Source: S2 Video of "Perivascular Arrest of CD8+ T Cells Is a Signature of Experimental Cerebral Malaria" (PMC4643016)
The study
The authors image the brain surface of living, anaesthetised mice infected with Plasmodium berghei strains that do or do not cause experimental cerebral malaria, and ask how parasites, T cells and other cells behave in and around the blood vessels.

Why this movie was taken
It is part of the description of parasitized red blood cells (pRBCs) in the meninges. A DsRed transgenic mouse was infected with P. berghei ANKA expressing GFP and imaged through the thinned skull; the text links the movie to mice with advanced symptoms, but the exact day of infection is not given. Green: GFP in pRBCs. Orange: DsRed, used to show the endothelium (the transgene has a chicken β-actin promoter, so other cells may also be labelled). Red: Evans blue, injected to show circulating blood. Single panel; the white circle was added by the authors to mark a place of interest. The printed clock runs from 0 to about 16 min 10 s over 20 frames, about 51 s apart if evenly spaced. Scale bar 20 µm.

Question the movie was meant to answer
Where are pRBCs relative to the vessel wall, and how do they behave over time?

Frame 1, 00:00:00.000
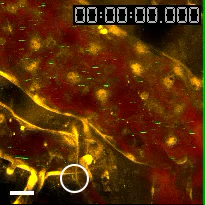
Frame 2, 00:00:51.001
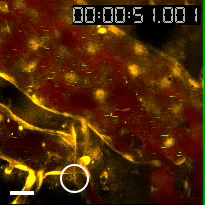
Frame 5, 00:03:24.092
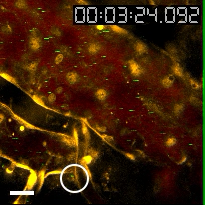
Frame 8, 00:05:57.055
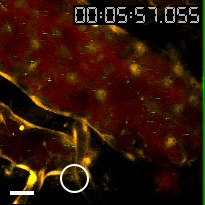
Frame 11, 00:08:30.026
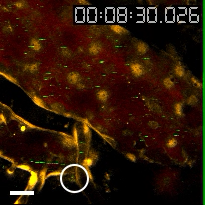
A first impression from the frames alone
A parasite stays arrested just outside the wall of a flowing branch for the whole movie. Blood-stage parasites are expected inside vessels. This compact GFP body keeps its place relative to the DsRed wall, while other pRBCs cross the branch lumen as single-scan dashes (clearly at 8:30, 11:03, 12:45 and 16:09). It therefore does not plug that lumen, and a perivascular position is the best reading. No gross Evans blue leak surrounds it, so exit without lasting local leakage is possible. This last step is inference, because no crossing was seen.

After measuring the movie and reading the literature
Malaria parasite parked just outside a brain vessel
One green malaria parasite signal sits still about 4 micrometres outside the wall of a flowing vessel on the brain surface of one mouse, which is what the authors circled it to show and counted in their paper.

What cannot be tested comes first. This movie has no depth view of the circled body and no label for macrophages or red-cell membranes, and no crossing was recorded. Whether it is outside every vessel, is an intact infected red cell, or left without leak cannot be settled here.

What is seen: one green body, in one movie, stays 4-6 px (about 4 µm) beyond the wall of a branch in 20 of 20 frames, while both shift about 3 px with the tissue. It is the only persistent green-dominant object after drift correction, 19.3 against 2.8 for the next. The branch is open: 9 green dashes in 7 of 20 frames, none in a control box, including all four times the first reader named. Only one dash is level with the body.

What went against the reading: the body is greener than red in 11 of 20 frames; in the other nine it is only slightly greener than surrounding orange. Continuity for the whole movie is likely, not shown. It is not simply compact, having a changing tail, and it lies in a faint DsRed-positive patch. That patch also carries a little more red than dark tissue nearby, 4.3 against 2.3 early and 1.5 against 0.7 later, close to unmixing error but leaning toward a grazing capillary or a trace of leak. I therefore put true extravascular position at about 0.7.

Absence of leak is not evidence here, because dye in the branch lumen beside the body is itself faint, 4-6 against 32-39 in the large vessel.

Other movies: S1 gives the contrast, one pRBC seen on a capillary at one time point. In S4, of five persistent green bodies two lie clear of vessel dye and one of those is bright and steady, with no endothelial label. S5 was untestable.

The source paper already makes the claim: the caption calls this an unmoving parasitized cell just next to the endothelium, Fig 2F-H gives depth views and counts, S2 Fig is used to argue against haemorrhage, and Fig 10 draws a cell outside the wall. PMC5131904 later reports parasites in perivascular spaces of intact vessels, infers extravasation and shows macrophage uptake. Nothing remains as new. Depth imaging with a macrophage label and bright lumen dye would separate a free cell, a remnant and a trapped capillary cell.

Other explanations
1. Remnant inside a DsRed-positive perivascular phagocyte. For: patch, tail, changing shape; such uptake is shown in PMC5131904. Against: no macrophage label; patch may be vessel wall. A sub-form of the best reading, about 0.4 within it; untested.
2. Cell stuck in a grazing or collapsed capillary. For: a DsRed strand at y about 173 and a second faint edge near y 180-181; slight red excess in the patch. Against: 0 of 20 frames show a dash there, though a blocked capillary would also show none. About 0.2-0.25.
3. Attached to the luminal face and displaced by blur. Against: offset beyond a resolved wall in 20 of 20 frames. Below 0.05.
4. Autofluorescent granule. For: orange-green granules lie near (107,185), and the body is yellowish in 9 of 20 frames. Against: late G/R up to 1.65, and 19.3 against 2.8 for that granule. About 0.05.
5. Noise, compression or drift. Excluded by a check.

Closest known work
Nearest outside paper, PMC5131904 (opened): "some fluorescent iRBCs localized to the perivascular spaces of intact vessels, suggesting extravasation (S4 Movie)", rapidly acquired by perivascular macrophages. Same site and same exit inference in P. berghei ANKA; differs in reporters and in showing engulfment. Nothing is left as new.
PMC4643016 (source; opened): the same object, same claim, and the argument against haemorrhage.
PMC11072469 (opened): review; asks whether iRBC or their products reach the perivascular space with or without barrier disruption.
PMC3486917 (opened): iRBC pass slowly without arrest, microhaemorrhages rare, perivascular fibrin; the passages read gave no parked extravascular iRBC.
PMC7671188 (abstract only): angiophagy of emboli, a possible route, not malaria.
PMC4102563 (abstract only): leukocyte imaging in ECM.

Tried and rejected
Green thresholds without masks picked up the scale bar, circle and saturated yellow cells; replaced by drift-corrected G-R with overlays masked. One registration call failed on an argument and was rerun. A green-pixel count in the branch box was contaminated by saturated wall and replaced by object detection with a control box; that detector masks the drawn circle and misses weak dashes, so 9 is a lower bound. S5 persistence failed because green fills the vessels. In S4, "five static bodies" was narrowed after tracking showed one wanders and only two lie clear of dye. The Evans blue estimate is from display colours and too weak to prove or exclude a local leak.

